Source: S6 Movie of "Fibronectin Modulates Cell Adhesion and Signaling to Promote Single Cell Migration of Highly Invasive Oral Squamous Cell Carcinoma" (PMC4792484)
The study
The authors compare two human OSCC cell lines, Cal27 (classed as low invasive, high E-cadherin) and SCC25 (classed as highly invasive, low E-cadherin), on or in different matrix proteins, and study their migration, adhesions and Rho GTPase signalling.

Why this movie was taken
OSCC biopsies contain tumour islands inside connective tissue, so spheroids of each line were embedded in 3D gels as a model. Three panels: left, Cal27 in collagen + fibronectin, with spheroids of different sizes; centre, SCC25 in collagen only; right, SCC25 in collagen + fibronectin. Collagen is 1.2 mg/ml; fibronectin is 10 µg/ml in the caption but 2 µg/ml in the main text. Greyscale transmitted light, apparently phase contrast (10x objective in the methods); no fluorescent marker. The caption gives 36 h at 10 min intervals; the printed clock runs from 00:00 to 34:40 (apparently h:min), and the file may show about every 20 min. No scale bar.

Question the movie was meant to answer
How do the spheroids and their cells behave over time in each gel, and does this differ with cell line or matrix?

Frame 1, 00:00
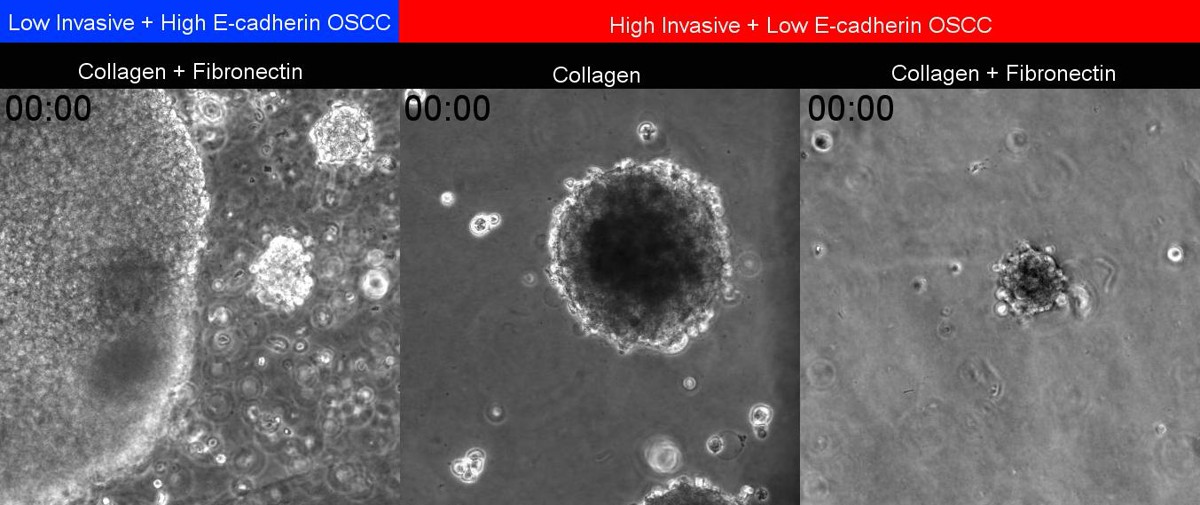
Each spheroid is a stand-in for an oral tumour island: carcinoma cells held to one another, through E-cadherin coupled to actin where they express it, and surrounded by a matrix they can grip. In other epithelial cancers, integrins such as α2β1 bind collagen and α5β1 or αv integrins bind fibronectin, while Rac and Rho balance protrusion against actomyosin contraction. Whether rim cells stay, leave singly or move as a group depends on that contest between cell-cell and cell-matrix adhesion. The experiment varies both sides: Cal27 against SCC25, and for SCC25, collagen with or without fibronectin.

At the start no invasion is evident. The Cal27 aggregates are cohesive, one very large with a smooth, continuous margin, beside two small clusters and many scattered rounded cells or fragments. SCC25 in collagen forms a compact ball whose rim cells are rounded and bulge individually, perhaps reflecting weaker junctions; its dark centre shows thickness and does not by itself indicate dead cells. SCC25 with fibronectin is a much smaller, knobbly cluster. No clear protrusions or outgoing strands cross into any gel, so the cells have probably not yet spread on the matrix. Because starting sizes differ greatly, later differences cannot automatically be credited to cell line or fibronectin.

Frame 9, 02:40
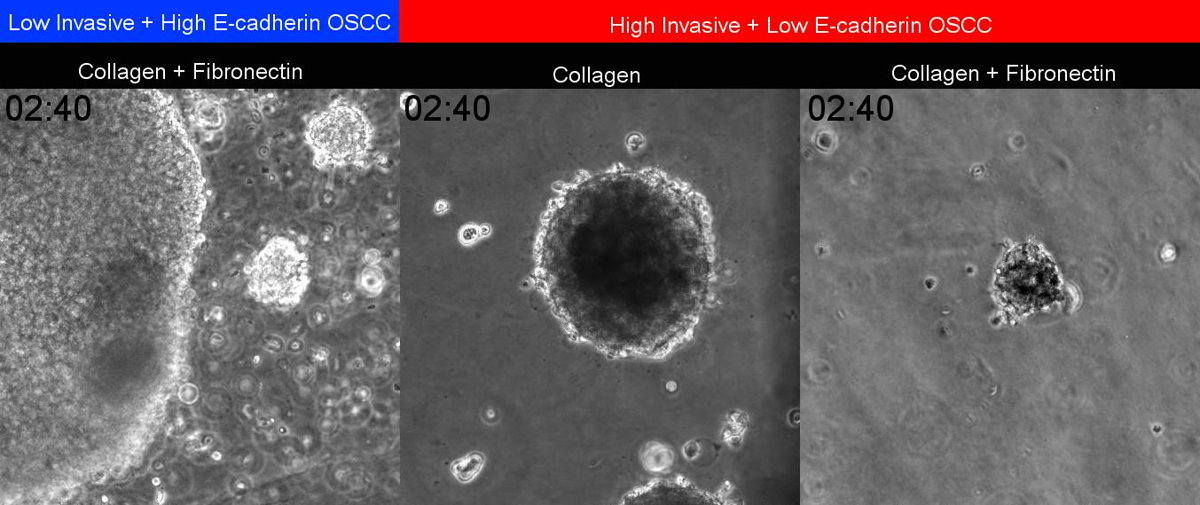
The cells are first remodelling their contacts within each aggregate, and no sustained invasion is visible yet. The central small Cal27 cluster draws in its knobbly edge and becomes rounder, consistent with compaction as cadherin junctions and cortical actomyosin pull neighbours together; the large aggregate keeps its continuous margin. The SCC25 spheroid in collagen remains coherent while some bulging rim cells settle into a flatter, tighter border. Its displacement is shared unevenly by nearby cells, so it more likely reflects gel deformation or drift than spheroid migration.

With fibronectin, SCC25 cells also compact first: the loose, rounded rim cells are drawn in and the outline is smooth and nearly round by about 01:20 to 01:40, so these cells can still pull on one another. From about 02:00 a small group juts from one lower corner, and a thin process reaches out from an upper corner. This may be early integrin-based traction, but the group is still attached and too short to call invasion. Separately, a rounded cell near the collagen spheroid abruptly turns lumpy between 01:00 and 01:20, suggesting blebbing, perhaps from cell death.

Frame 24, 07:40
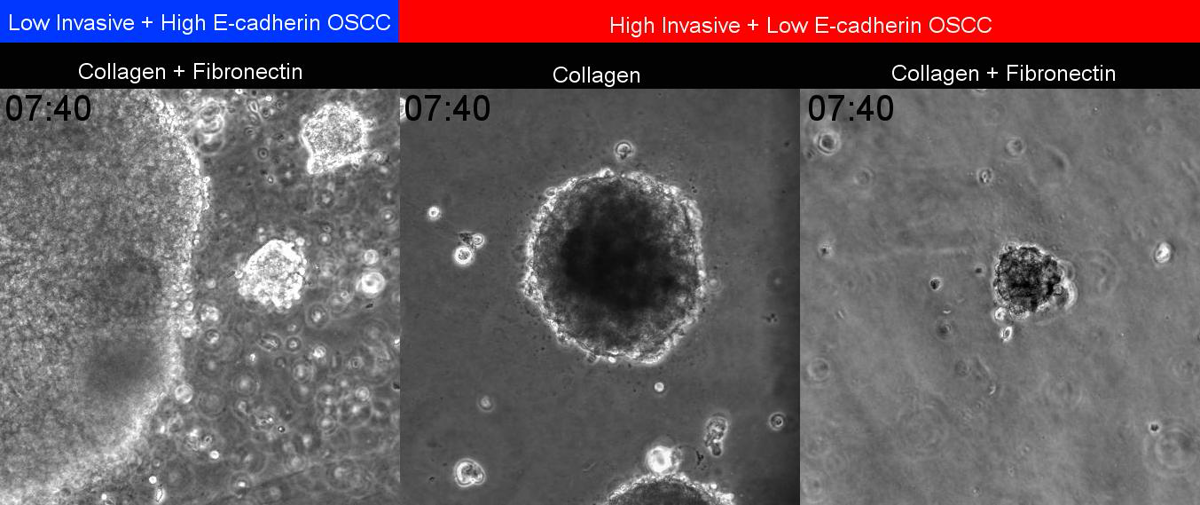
The SCC25 cells with fibronectin now let one cell go while the rest of the cluster holds together. At the lower corner a tapered process pushes out of the cluster at 05:40 and lengthens by 06:00; at 06:20 the cell body has followed it and rounds just beyond the edge, and by 06:40 to 07:00 a narrow strip of gel separates it from its neighbours. A protrusion that leads, with the body following, fits integrin traction and actomyosin pulling better than passive shedding. By 07:40 the cell is oval with a short process on its far side, so it is polarised outward, though only about a cell diameter from the cluster; a thin tether out of focus is possible. A second, round cell sits at the same corner and stays attached. The remaining cluster becomes rounder, suggesting that cell-cell tension still dominates there.

In collagen alone, the SCC25 spheroid keeps its rim. One flank straightens and a dark cleft separates an outer cell layer from the mass beneath, probably through uneven tension or cell rearrangement, without escape.

The small Cal27 clusters become more angular, so the central cluster's earlier rounding was not lasting compaction; its edge cells may now be gripping the gel. The large aggregate's margin stays continuous.

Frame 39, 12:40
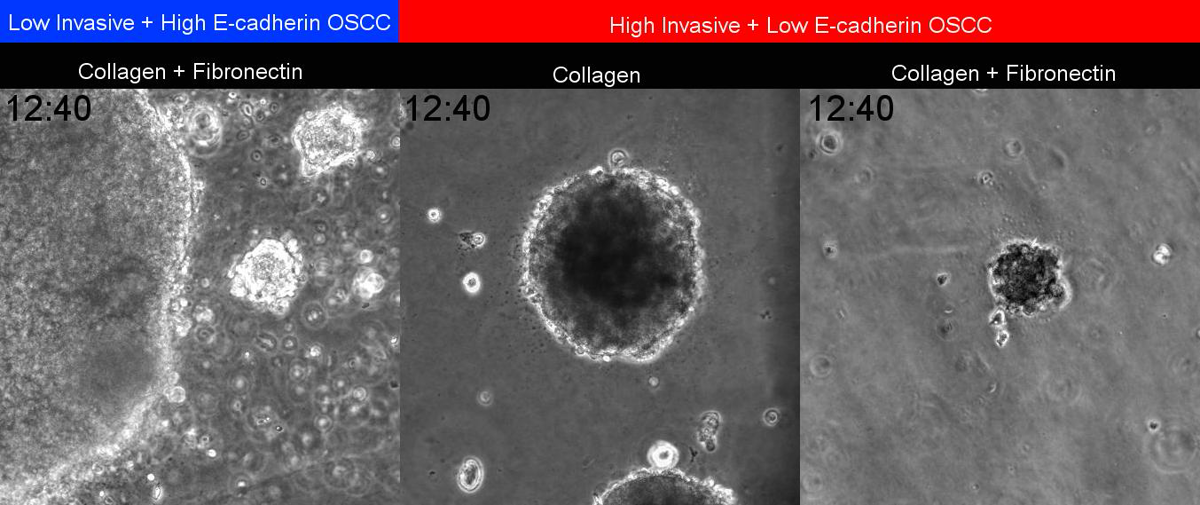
The SCC25 cell that left the fibronectin-containing cluster keeps polarising without travelling. It extends a fine outward process around 08:00 to 08:20, becomes a narrow spindle at 11:00 to 12:00, then shortens and turns lumpy against its attached neighbour by 12:20 to 12:40. Repeated extension and recoil suggest active protrusion with integrin grip, but its position hardly changes, so front and rear traction are probably nearly balanced. The attached corner cell also becomes more angular.

The SCC25 spheroid in collagen alone re-rounds: its straight flank bulges out and the cleft fades, so that separation was a reversible rearrangement, not the start of detachment. Single cells in this gel are not inert. One round cell, touching a smaller neighbour at 07:40, moves off by more than its own diameter while the neighbour barely moves, and another becomes oval. The first stays rounded as it moves, which could be amoeboid crawling or movement of a loosely held cell.

The central Cal27 cluster begins to sort into a compact core and a looser rim, with a dark gap opening along one side by 12:40; core tension may be pulling away from weakly attached edge cells. The upper cluster's corner sharpens, then blunts, suggesting transient pulling on the gel. The large aggregate's slight retreat is mostly shared with its neighbours, so it is largely drift.

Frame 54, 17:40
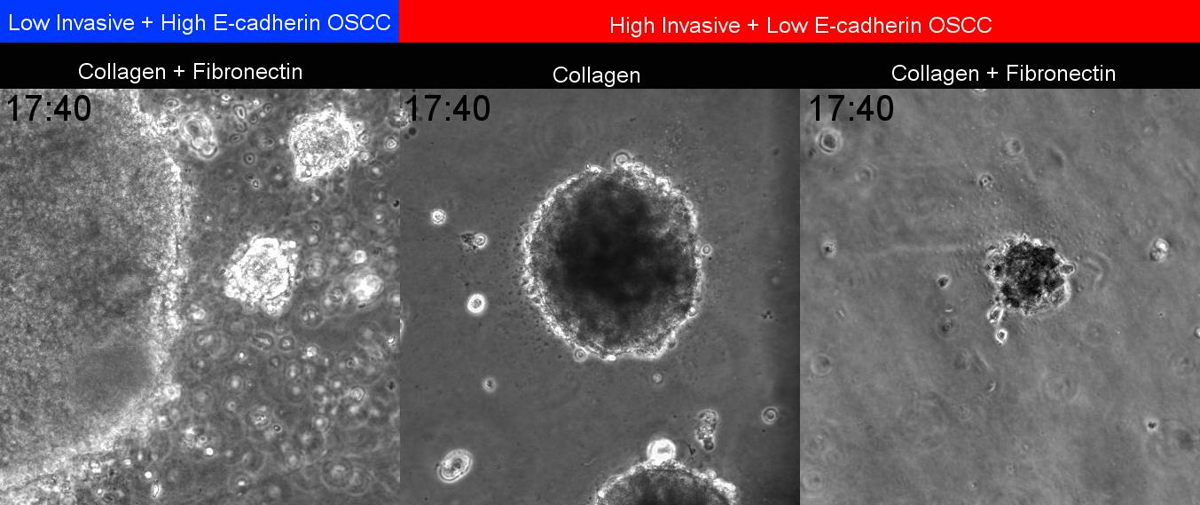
The SCC25 cells with fibronectin are now loosening their cluster at more than one place. From about 16:00 its compact outline becomes knobbly, a small projection appears on the flank away from the shed cell by 16:40, and by 17:40 several rim cells jut separately around a dense core, so the cluster covers roughly a quarter more area than at the start. Weak cadherin junctions giving way to integrin-based protrusion would explain this, though rounding or blebbing of rim cells could look similar. The shed cell does the opposite: it rounds up and stays in place, with only a brief blunt side process at 13:20. The attached corner cell sends out a forked process and then a thin link toward it, so the two may regain contact.

In collagen alone, the SCC25 spheroid changes its contour slightly and sends out no invasive strand. Small round bodies, smaller than most cells, sit at one flank from about 14:20 and at the lower rim, perhaps large blebs or extruded fragments. The wandering round cell covers about another diameter, so motility need not require fibronectin.

The Cal27 central cluster separates further, its gap now running along much of the boundary between smooth core and loose rim. A rounded cell starts to bulge from the ring-like cluster beside the large aggregate, and the upper cluster keeps a pointed corner.

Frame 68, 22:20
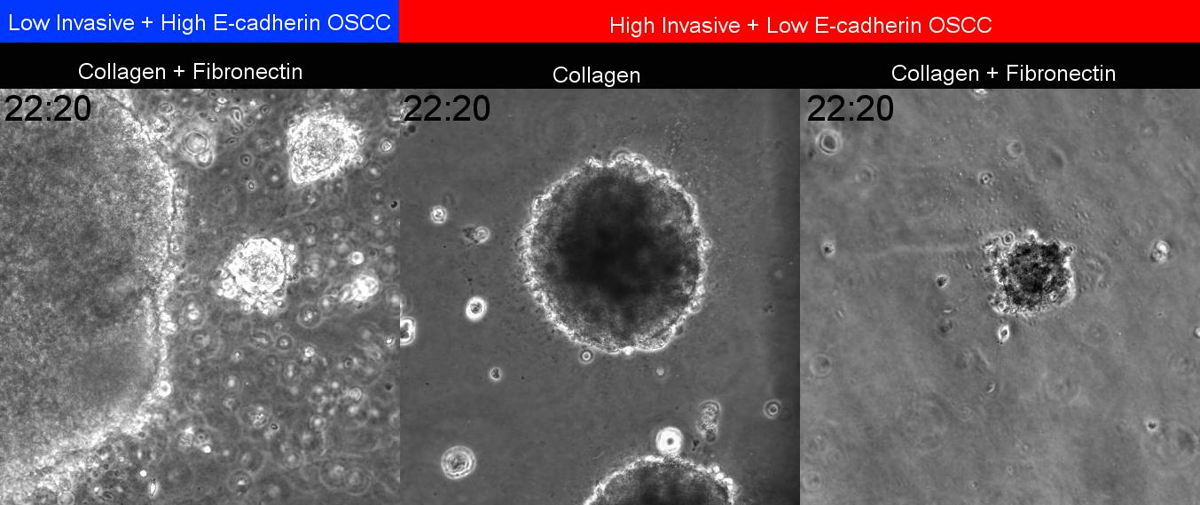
The SCC25 rim cells with fibronectin protrude and snap back, and the cluster as a whole spreads. The attached corner cell stretches until 19:40 to 20:00 into a thin spindle pointing outward beside the shed cell, not joined to it. At 20:20 it has shortened sharply, and by 21:00 it is a round cell at the rim again. Such fast recoil fits a loaded front adhesion giving way under actomyosin tension while the cell's junctions with the cluster hold. Its return widens the gap to the cell shed hours earlier, which remains oval and nearly still. On the opposite side another spindle grows from about 19:00, peaks near 21:00 and collapses by 22:20. Meanwhile the cluster covers about a third more area than at the start, so its cells are flattening or spreading apart even where none escapes.

The SCC25 spheroid in collagen smooths its border as bulging rim cells become less distinct and does not enlarge in the same way. Small round bodies sit just outside it, without an invasive strand, and the wandering round cell stops from about 19:00.

The core of the central Cal27 cluster stays smooth and compact inside its loosened rim. The cell bulging from the ring-like cluster becomes a distinct rounded cell at its edge by 20:00. A dark seam lengthens along the large aggregate's margin, perhaps between an outer cell layer and the mass beneath, but no cells escape there.

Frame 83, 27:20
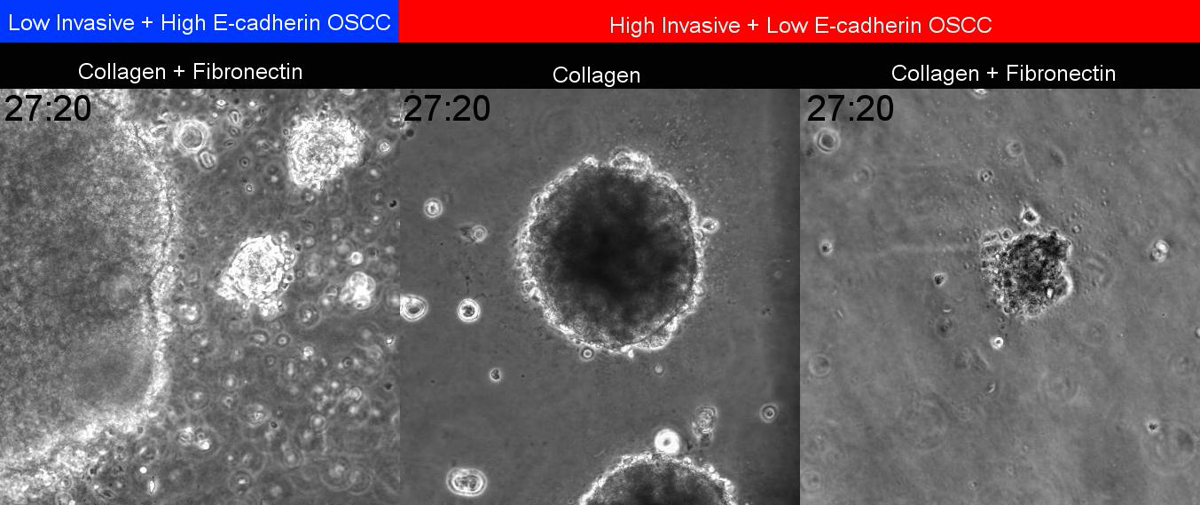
The SCC25 cluster with fibronectin lets out a second cell, from the side opposite the first. The rim spindle that collapsed there is replaced by a rounded cell by 23:00; it is teardrop-shaped near 26:40, narrow end toward the cluster, and by 27:20 is a rounded body almost clear of it. That sequence fits a weak junction yielding, though a thin tether could remain. The first shed cell lengthens until about 24:00, with a tail toward the cluster, then rounds up by 24:40 about half a diameter farther out, as if the rear had let go; it then stays round. The cluster's footprint is now roughly half as large again as at the start.

The SCC25 spheroid in collagen alone does something similar. A smooth bulge appears on one flank around 24:20, becomes a round cell by 25:40, and by 27:00 to 27:20 hangs outside the rim on a narrow neck, with coarse granules inside. Fibronectin is therefore not strictly needed for a rim cell to leave, but this blister-like exit with no leading process looks more like extrusion or blebbing, perhaps of a dying cell, than crawling. An isolated cell below it elongates, through either spreading or early division.

The Cal27 cores stay compact. The rounded cell at the ring-like cluster turns two-lobed from about 26:20, perhaps by division, and the large aggregate's seam persists within its margin.

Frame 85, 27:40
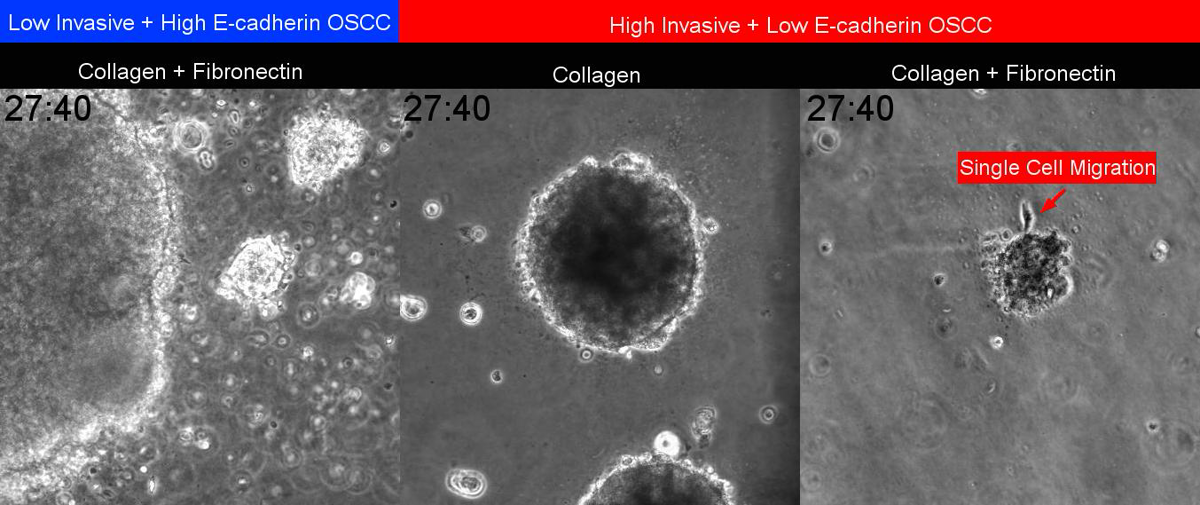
The SCC25 rim cell with fibronectin has repolarised: within 20 minutes its rounded body becomes a narrow spindle pointing away from the cluster. The fast switch, and the outward orientation, argue against passive shedding or a dying cell. They fit actin-driven protrusion at the front, probably Rac-dependent, with integrins gripping the matrix and actomyosin drawing the body into line. The movie's authors label this single-cell migration, but the tip advances only slightly while the rear now reaches the cluster edge. So far the cell has mostly changed shape, and it was probably less free at 27:20 than it looked, with a thin tether remaining or renewed contact at its rear. The cell shed earlier from the opposite side stays round and in place, so leaving the cluster does not by itself keep a cell motile.

The SCC25 spheroid in collagen alone keeps its rounded cell just outside the rim, and the Cal27 aggregates keep their compact cores and loosened edges, with no visible change beyond small shifts.

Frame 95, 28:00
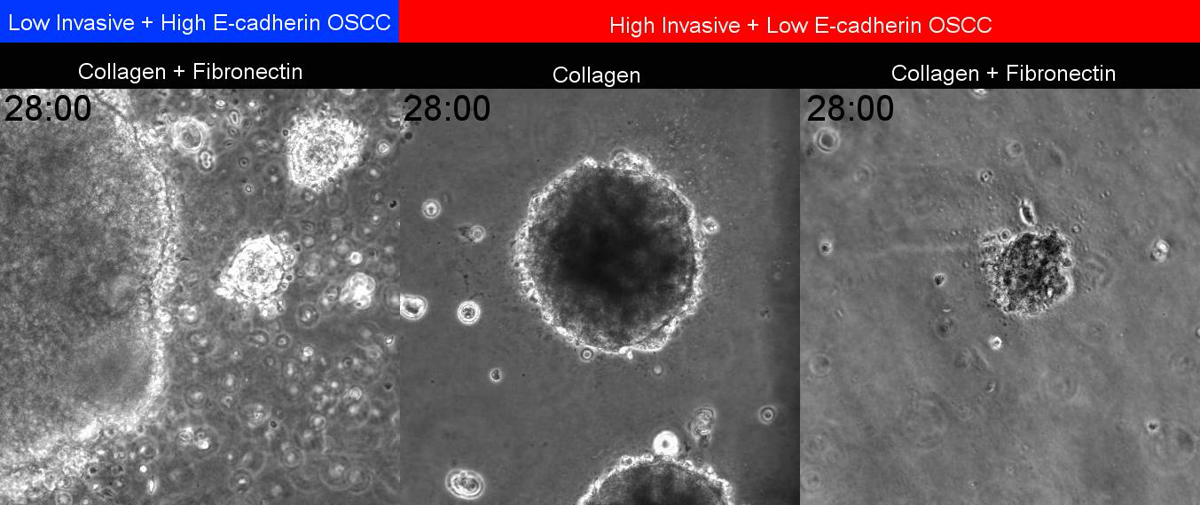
The SCC25 cell with fibronectin now appears to let go of its cluster by pulling in its rear. At 27:40 its tail still met the cluster edge. Twenty minutes later the cell is shorter, a narrow strip of gel separates it from the cluster, and its tip has hardly advanced. A front that holds while the rear shortens is what a mesenchymal-type step would produce: integrins probably anchor the front while Rho-driven actomyosin contraction breaks the last weak junction or rear adhesion. Recoil of a stretched tether would look similar, and a thin link out of focus could remain. The cell keeps its elongated, outward-pointing shape, unlike the earlier shed cell, which rounded up and stalled. Even so, one rear retraction is not yet sustained migration; that would need the front to advance again.

The SCC25 spheroid in collagen alone keeps its rounded cell beside the rim, and the Cal27 aggregates keep their compact cores and loosened edges, with no new cell release.

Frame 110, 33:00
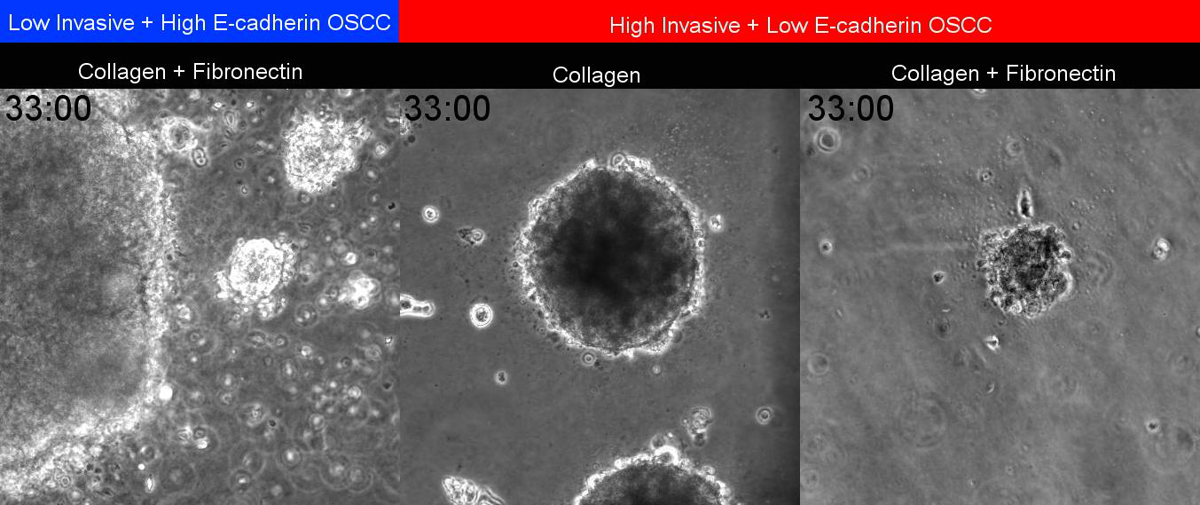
The SCC25 cell freed from the fibronectin-containing cluster takes one real step, then stalls. Between 28:00 and 29:00 its body moves about one cell width farther out, turning oblique to its first axis at 28:20 before drawing in. It is round by 29:40 to 30:00, with a brief sideways point at 30:20, then elongates again from 31:00 into a spindle close to the original outward axis. Renewed actin protrusion and integrin grip probably drive this, perhaps along the same fibres, but the cell lengthens both ways: its front gains only a fraction of a cell length and its rear reaches back almost to the cluster by 32:20. The body has not advanced since 29:00, so this is weak, intermittent motility.

In collagen alone, a clear gap now separates the round, granular SCC25 cell from its spheroid, but it stays nearby. The isolated cell that wandered earlier pinches into two lobes by 30:40, yet looks single and round by 32:00. Cytokinesis may have failed and the furrow regressed, or daughters may have turned to lie one above the other. Other isolated cells elongate, again without fibronectin, while the spheroid sends out no strand.

The Cal27 central cluster keeps a smooth core while loose edge cells stand apart from it, rounded rather than spindle-shaped. At the large aggregate's margin a bright, rounded cell bulges into the gel from about 32:40.

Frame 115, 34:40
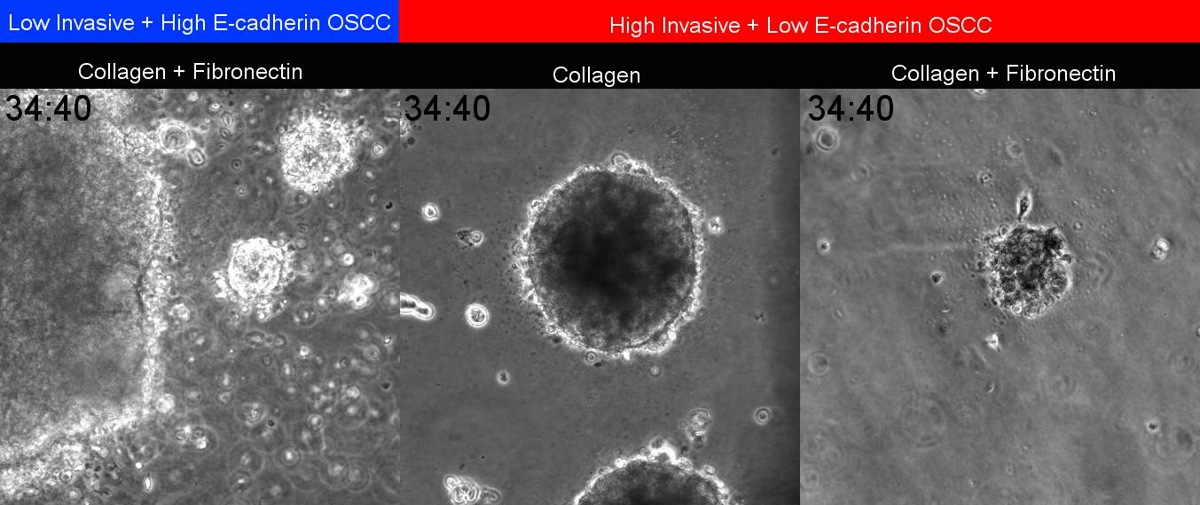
The SCC25 cell outside the fibronectin-containing cluster ends the movie polarised but almost stationary. It narrows into a teardrop, its thin end toward the cluster, while its outer end does not clearly advance. Its front probably keeps its integrin grip while a trailing process remains anchored, so protrusion and contraction reshape the cell without carrying it forward. The cell shed from the opposite side also stays put, though it is no longer round but angular with short points.

The SCC25 spheroid in collagen alone keeps a continuous rim and sends out no strand. Its one released round cell lies beyond a narrow gap, unpolarised, and isolated cells only change shape.

The Cal27 cores remain compact, with loose, rounded cells and small groups lying around the central one. The bright, rounded cell bulging from the large aggregate's margin becomes dimmer and lumpier from about 34:20, perhaps through division, blebbing or respreading, but stays beside it.

Over nearly 35 h, SCC25 with fibronectin spread its cluster and released two clearly polarised cells that each ended only a cell diameter or two away. SCC25 in collagen released a rounded one, and Cal27 loosened rounded edge cells without polarised escape. That fits weaker cell-cell adhesion plus matrix grip, but one small cluster cannot separate fibronectin's effect from spheroid size.

